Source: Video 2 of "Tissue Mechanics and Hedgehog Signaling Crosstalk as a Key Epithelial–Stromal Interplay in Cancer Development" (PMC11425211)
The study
The authors examine matrix stiffness and Hedgehog signalling in oral and oesophageal cancer development, using mouse models, patient tissue and cells cultured on hydrogels of defined stiffness.

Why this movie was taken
It belongs to a collective migration assay. HSC3 cells (a human oral squamous carcinoma line) were confined at the centre of an RGD-functionalised methacrylated hyaluronic acid hydrogel with a PDMS mold, cultured for 24 h, then filmed in medium with 1% serum and mitomycin C. Conditions were soft (5 kPa) or stiff (20 kPa) gel, with or without the GLI2 inhibitor GANT61. The condition is not printed in the frames; from the order in the text this is probably the stiff gel without GANT61. Single panel, brightfield, no fluorescent marker. Drawn lines: green, initial position of the cells; blue, final position at 18 h. Images were taken every 20 min at 20x; the printed clock runs from 00:00:00 to 18:00:00. The red scale bar is unlabelled, probably 100 µm as in the matching figure.

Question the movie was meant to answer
How do the cells at the edge of the sheet move over 18 h on this substrate, for comparison with the other conditions?

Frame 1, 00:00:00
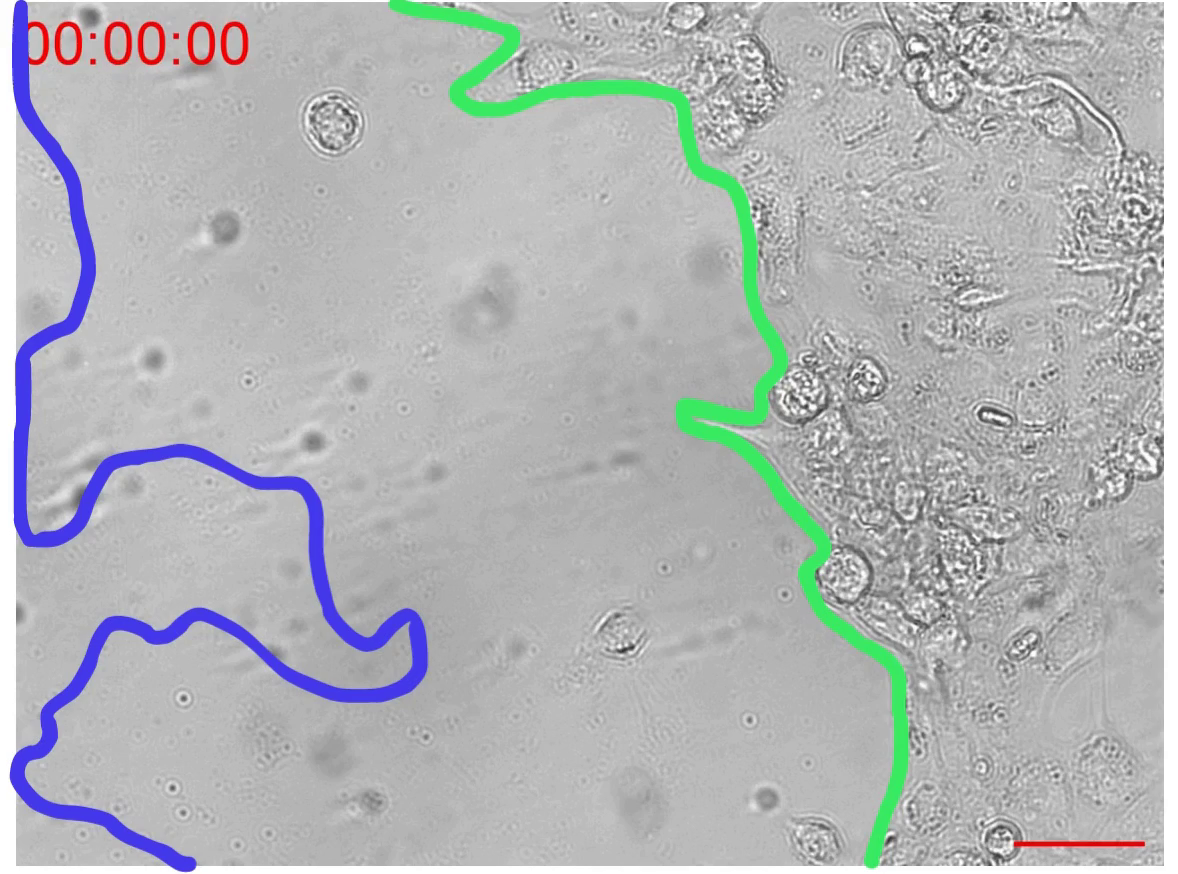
The HSC3 sheet, human oral carcinoma cells, has been released from its mold and now has a free edge facing bare hydrogel. These cells grip the gel's RGD peptides through integrins. In other epithelial sheets, edge cells extend actin-driven lamellipodia, pull on new adhesions with myosin, and tow followers through cell-cell junctions. A stiffer gel resists that pull, which typically strengthens adhesions and mechanical signalling. The experiment asks whether stiffness, acting with the Hedgehog effector GLI2, changes how the edge moves; this is probably the stiff gel without inhibitor. Mitomycin C crosslinks DNA, which slows replication without stopping it at once in other human cells (PMC4278321), so any advance should come mainly from migration and spreading rather than new cells.

At time zero the edge is uneven and not yet organised into obvious leader-led fingers. Some cells in the sheet are so flat that their borders barely show, whereas others are rounded or heaped up; the round ones could be weakly attached, dividing, dying or arrested, and brightfield cannot say which. Midway along the edge, cells already extend one tapered protrusion onto the gel, and another group projects ahead near the top. A few isolated cells sit in front, one fully round and two partly spread, probably strays from seeding. A single frame shows this polarity but no movement.

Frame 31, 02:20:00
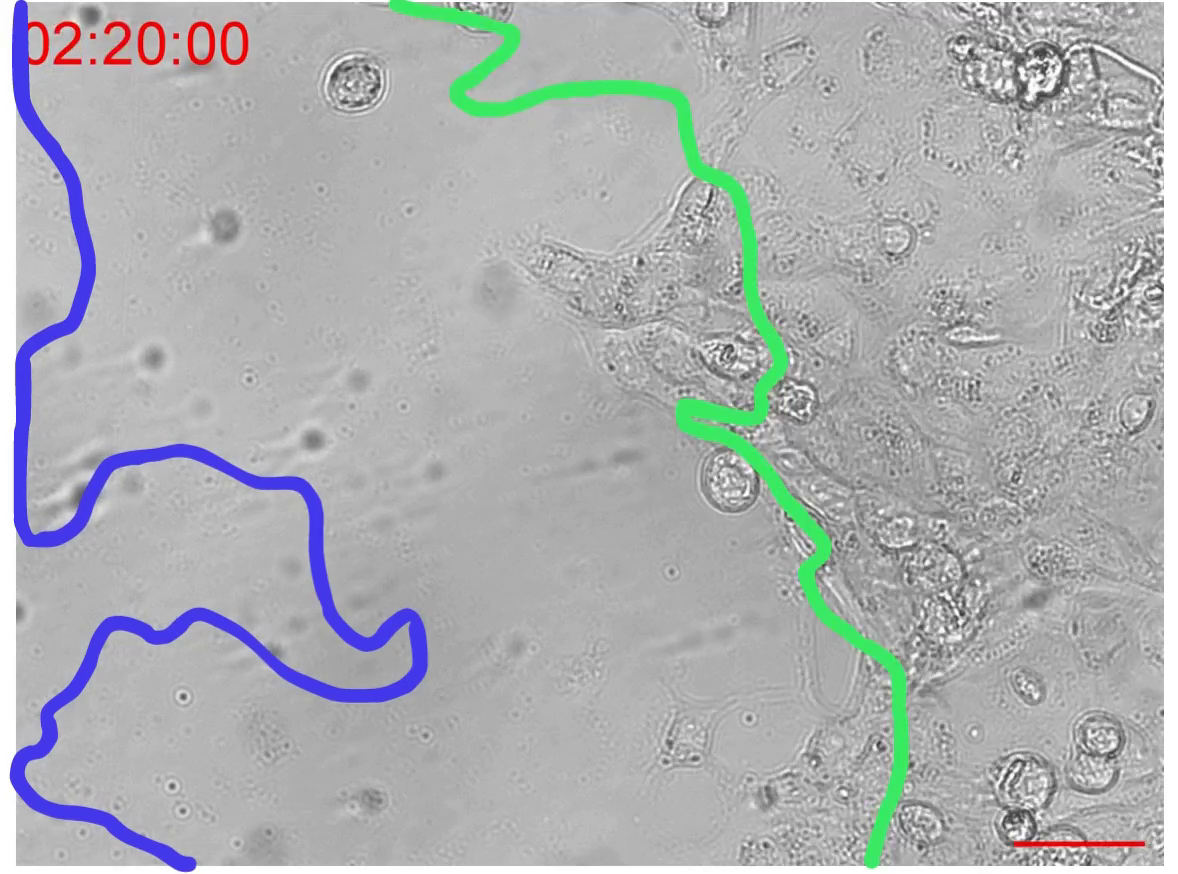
The sheet has begun to invade the bare gel, but unevenly: cells on the upper-middle edge, some from the clump just above, have spread into a multicellular wedge. Little crosses the starting line in the first 40 minutes, resembling the 30 to 45 minute pause before lamellipodia in freed MDCK sheets (PMC6110746); then the wedge grows, and its tip is now well over one cell length ahead. The cells stay in contact, so junctions probably share the load, with actin protrusion and integrin traction at the front doing the pulling. Behind them, heaped cells have partly thinned and dispersed, which probably supplies area and followers to the front.

The group that projected near the top has left that position, moving mostly out of view, so early polarity did not predict the leader here. The front also gains by taking in strays: one that began well over a scale bar ahead of the lower edge crawls back and lies against it by 01:40, and near the bottom spread cells now touch the edge through thin processes. One round cell has shifted outward along the edge without spreading, perhaps carried by neighbours; the detached round cell farther out barely moves, consistent with poor adhesion.

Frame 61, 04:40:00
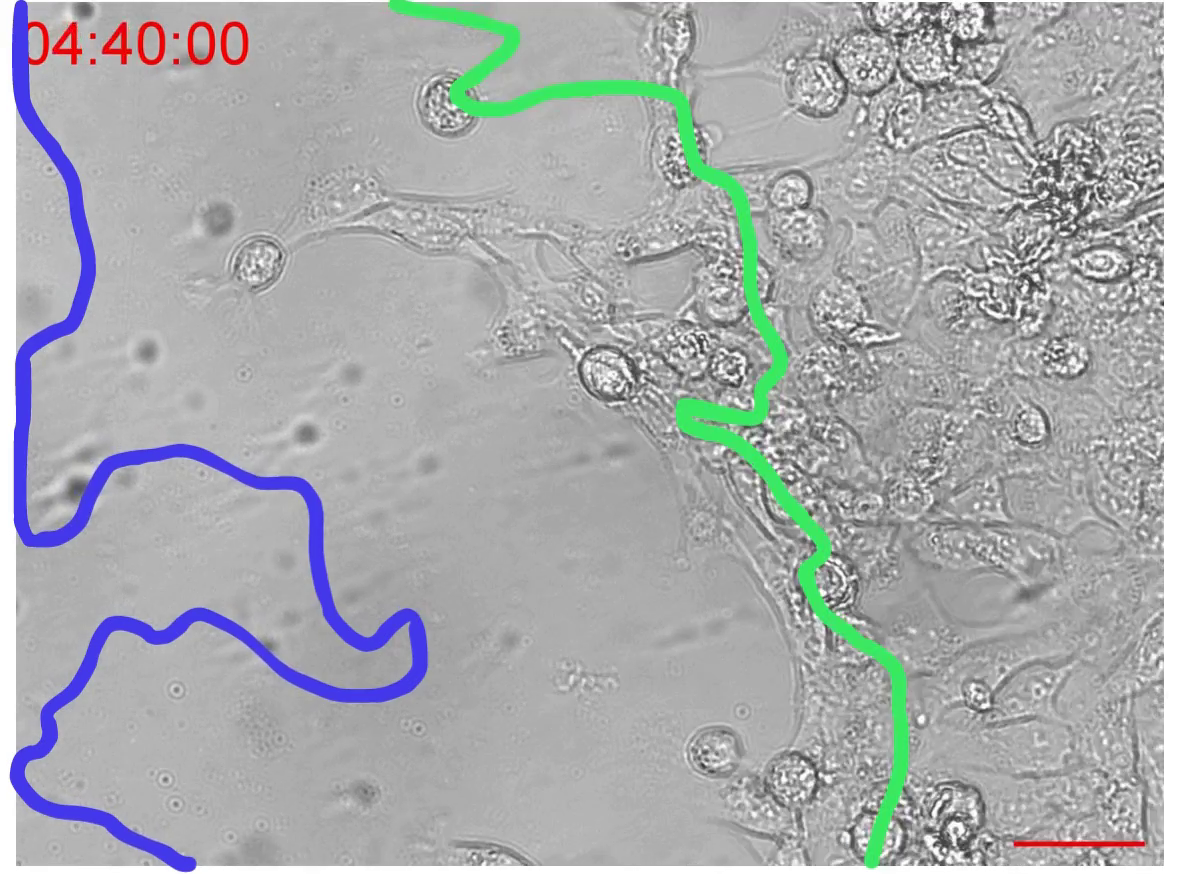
The wedge is becoming a stretched strand, so invasion is now led by loosely linked cells rather than a broad front. Its tip cell rounds by 02:40, yet advances steadily to 04:40, covering nearly two scale-bar lengths. A thin process joins it to elongated followers and a faint protrusion lies ahead, so it probably pulls with small adhesions; pushing from behind is less likely. Gaps behind it suggest that traction exceeds what some junctions can hold. Behind the tip a second round cell elongates at 03:20, is two similar bodies at 03:40 and flat by 04:00, probably a division by a cell already past replication when mitomycin was added.

Lower down, cells stretch along a smooth concave edge that advances little, perhaps under a shared actomyosin cable. A stray near the bottom rounds on a long tether, then swings back toward the sheet.

Inside the sheet, borders sharpen, holes open and strands converge on a growing clump, suggesting contraction, although focus may add contrast. The upper detached cell moved toward the sheet, elongated, then rounded and moved back out, so my poor-adhesion reading was wrong: it can grip the gel.

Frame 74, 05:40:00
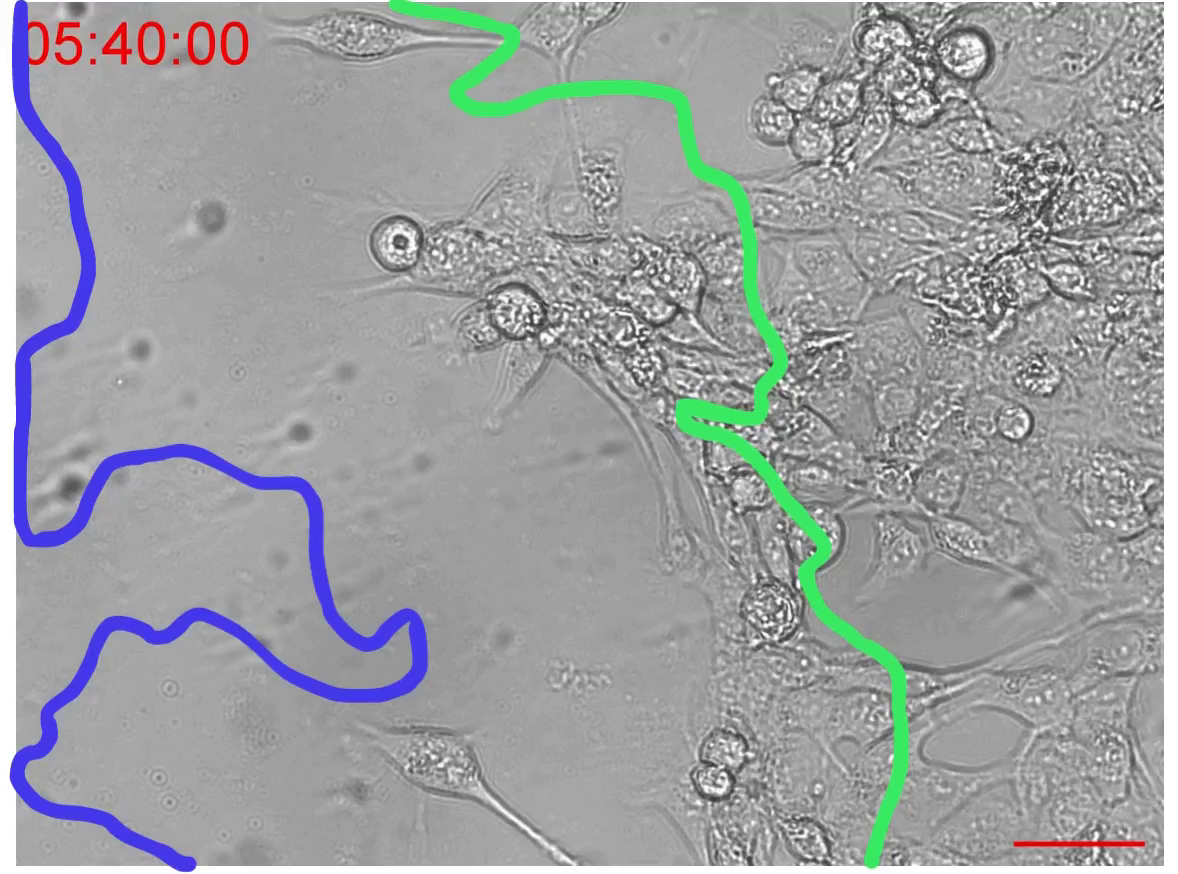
The strand gathers back into a thick multicellular front, so its lead was provisional. The tip cell creeps out and holds until 05:20, with a thin protrusion ahead and a stretched follower behind. By 05:40 a round cell, probably the same one, sits more than one scale-bar length back against that follower. Loss of front adhesion under tension in the strand would explain such a fast recoil, and the intact link suggests the junction outlasted the grip. Meanwhile the cells behind keep advancing and put out new pointed protrusions, so leadership probably passes to them.

The concave lower edge now advances by over half a scale bar, so my suggestion of cable restraint held only briefly, if at all. It takes in the returning stray, which by 05:00 overlaps an edge cell that had itself rounded; two round bodies sit there at 05:40. Two gaps widen behind, so the sheet gains ground partly by stretching and thinning rather than by adding cells. The upper stray grips again and becomes a spindle, and another spindle cell enters from below trailing a long tail; both suggest slow rear release.

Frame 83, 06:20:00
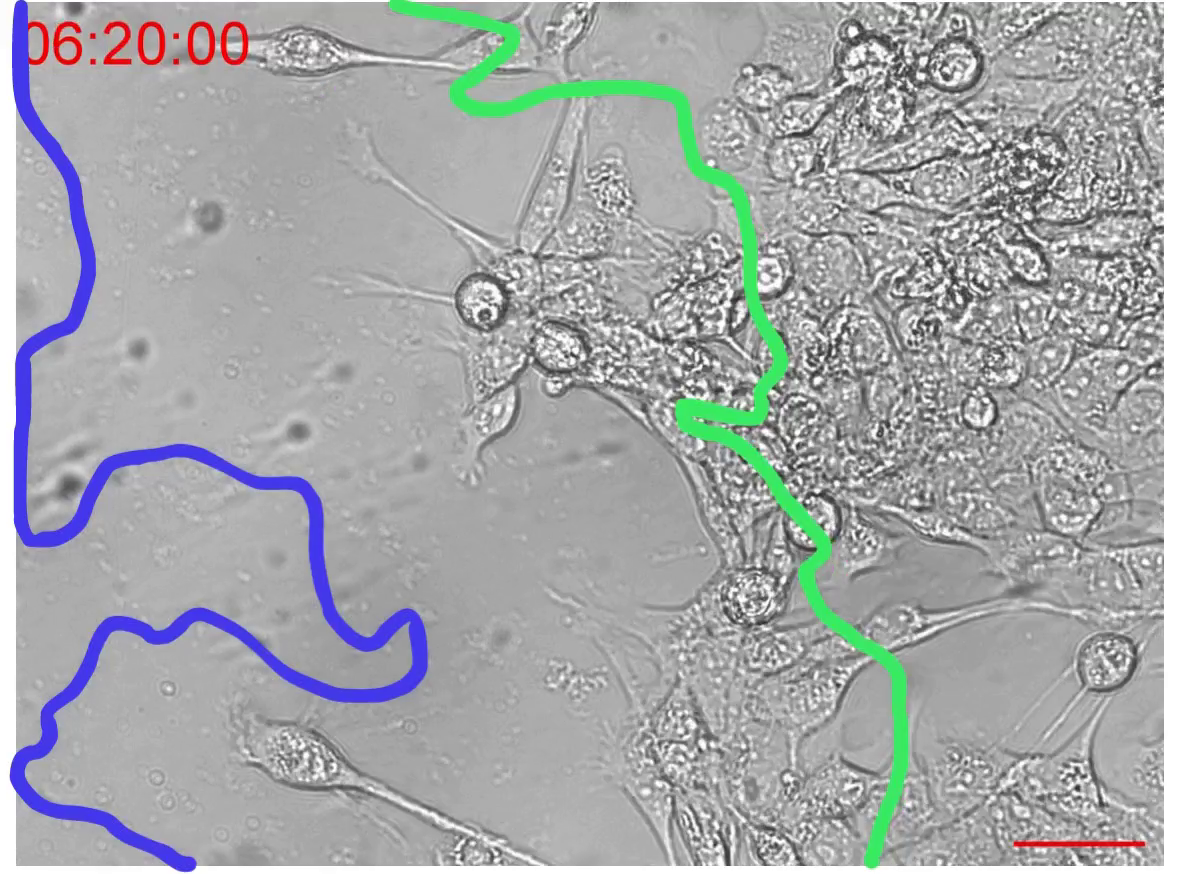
The central front gives ground while the lower front and single cells advance, so adhesion and contraction trade places along one edge. The round former tip cell slides back about another half scale bar or more, mostly by 06:00, and the round cell beside it follows. Thin processes remain stretched over the gel ahead, and an upper one ends in a fan, so some grip persists while tension, probably actomyosin-driven, reels the bodies in. Only one cell below them lengthens outward, so I expected the leadership handover too soon.

Lower down, the two round bodies at the edge flatten into the sheet, and fringed protrusions move ahead. Behind them the lower gap opens widely; a spread cell beside it rounds within 20 minutes, leaving straight fibres that are probably retraction fibres. Overstretching could explain this, as could mitosis in a cell already past replication. The lower spindle advances roughly one scale bar and broadens its front, outpacing the sheet, while its long tail persists.

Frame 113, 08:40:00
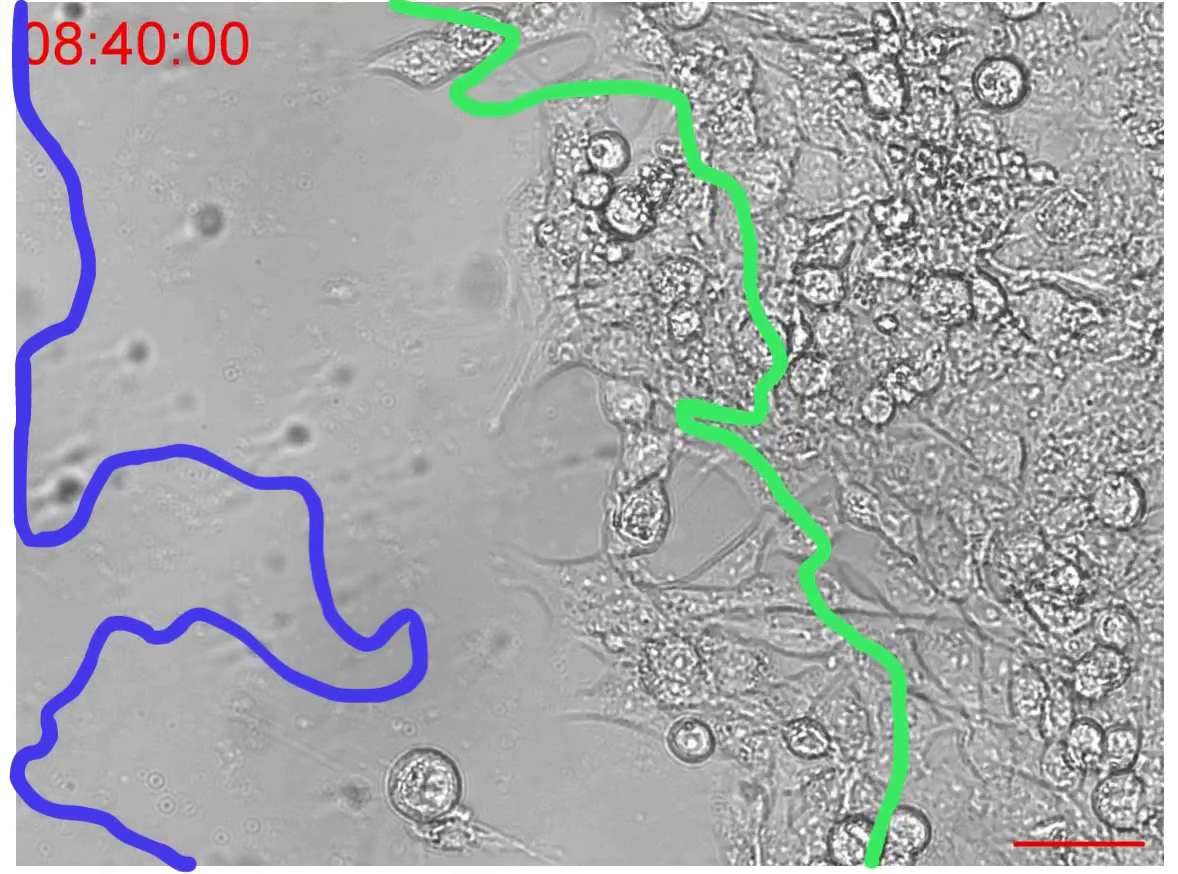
The HSC3 edge switches from a narrow strand to a broad front, with bodies drawn in at its tip while neighbours spread around them. The cell that had lengthened outward below the strand rounds by 06:40, so it did not take over leadership. Three round cells then swing together toward the top and back to the sheet, suggesting lost grip under contraction but retained cell-cell links. A fourth, smaller round body lies against the former tip cell from 07:40, perhaps its daughter, perhaps a cell hidden before. Mostly after 08:00, flat cells fill the upper recess and surround them, so leadership probably becomes shared across many lamellipodia.

Lower down, spread cells advance about half a scale bar and the torn gap largely refills, so that opening was transient. A short chain of cells now bridges the concave edge, enclosing bare gel.

The lower spindle runs ahead until 08:00, but by 08:20 a large round cell lies about two and a half scale bars back beside a tail remnant. The spindle's tail-side neighbour is still there and was dragged back too, so the round cell is almost certainly the spindle itself, recoiled after losing front adhesion. Solo speed therefore need not last.

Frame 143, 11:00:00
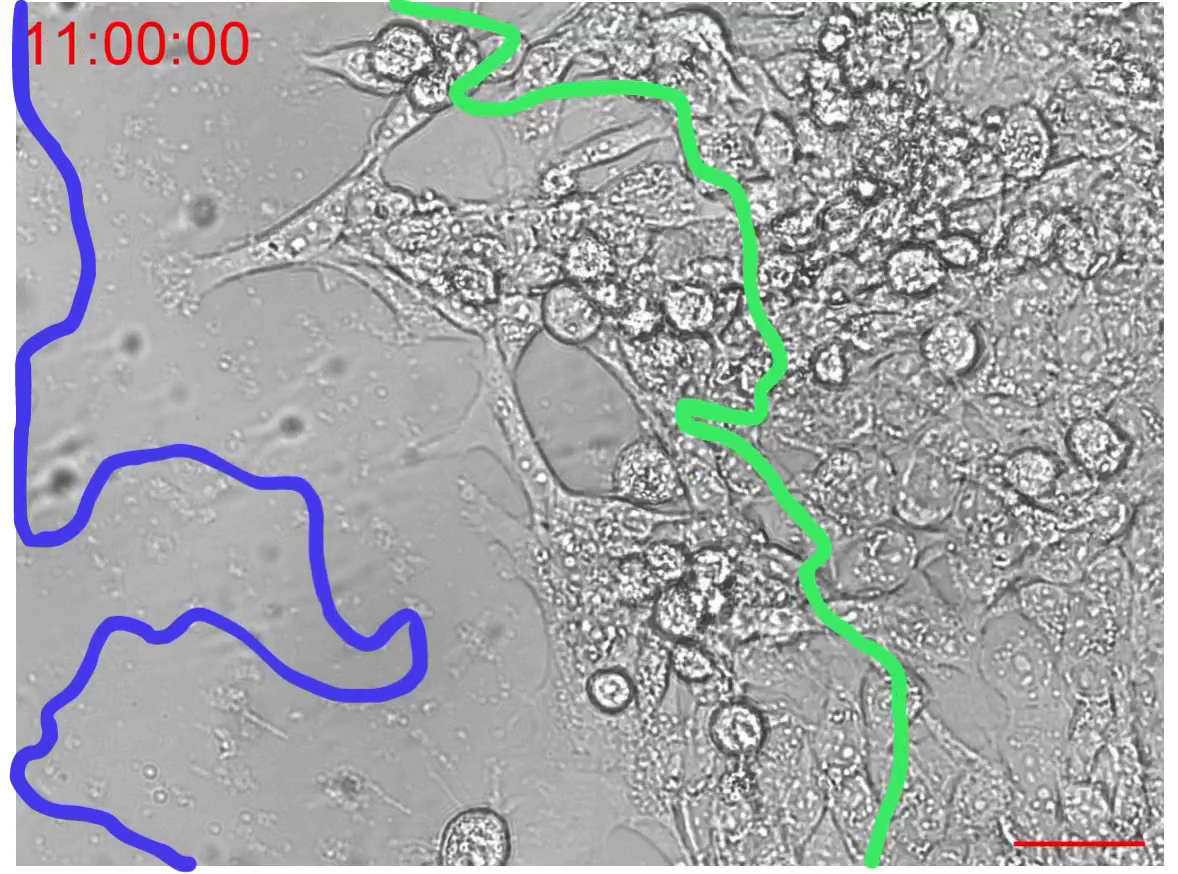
The HSC3 front concentrates its advance into a leader again, this time with a broad base, so the shared leadership I proposed at 08:40 was short-lived. Flat cells draw into pointed protrusions by 09:40; one then pushes outward, carrying its fanned tip about one scale bar between 10:20 and 11:00. The fan probably holds actin-rich protrusion and new integrin adhesions, while arms joining the leader to the upper group and to cells behind it spread the load better than the earlier single strand did.

The earlier chain across the concavity shortens as its upper cells merge into the sheet by 09:00, leaving one cell slung between two tapered attachments until about 10:20. A second protrusion then lengthens toward the lower front and meets it by 10:20, forming a bridge farther out. Its smooth, inward-curved edges suggest contractile tension between anchored ends, while cells behind fill much of the older gap and the slung cell rounds up against them.

The large round cell drifts back toward the sheet without respreading. Inside, strands still converge on the clump, while flatter cells cover the lower sheet, consistent with uneven tension.

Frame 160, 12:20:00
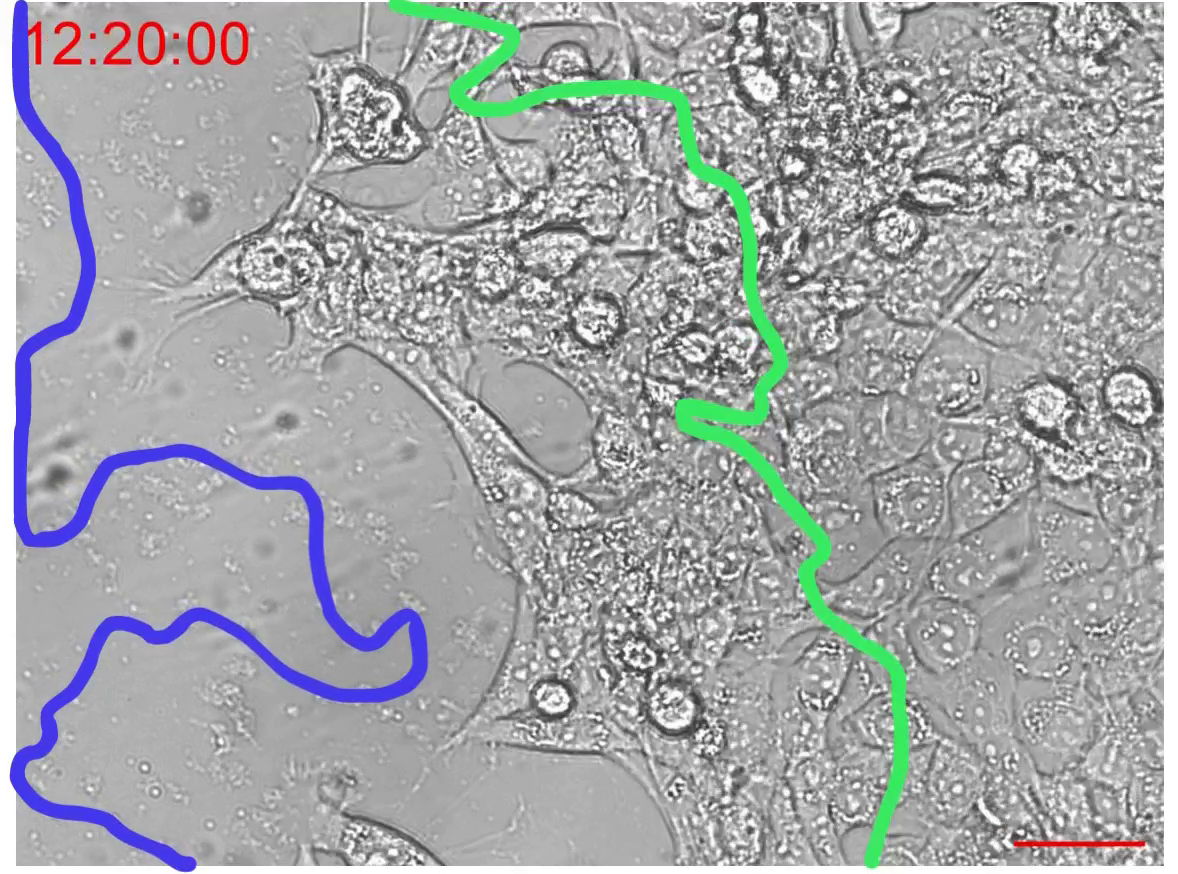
The HSC3 leader outruns its grip again, but this time the loss is smaller because followers hold the ground. Its tip advances to 11:20, and by 12:00 the front has split into two diverging protrusions, the longer just crossing the final line. By 12:20 both are gone, leaving a rounded body about two thirds of a scale bar back with fine spikes ahead, probably retraction fibres. The body lies about where the leader stood at 11:00, within a thick wedge, so adhesion failed mainly at the tip.

The upper clump compacts and shifts toward the wedge after their link stretches thin, suggesting shared tension, while flat cells fill most of the recess. The bridge thickens around a shrinking gap. Lower down, heaped cells flatten and a corner extends roughly one scale bar.

The large round cell, probably the same one, respreads and crawls outward, so its detachment was reversible. Inside, a round cell becomes lobed at 11:20, then flat cells occupy its place: probably division, allowed if replication preceded mitomycin, though blebbing and respreading could look similar.

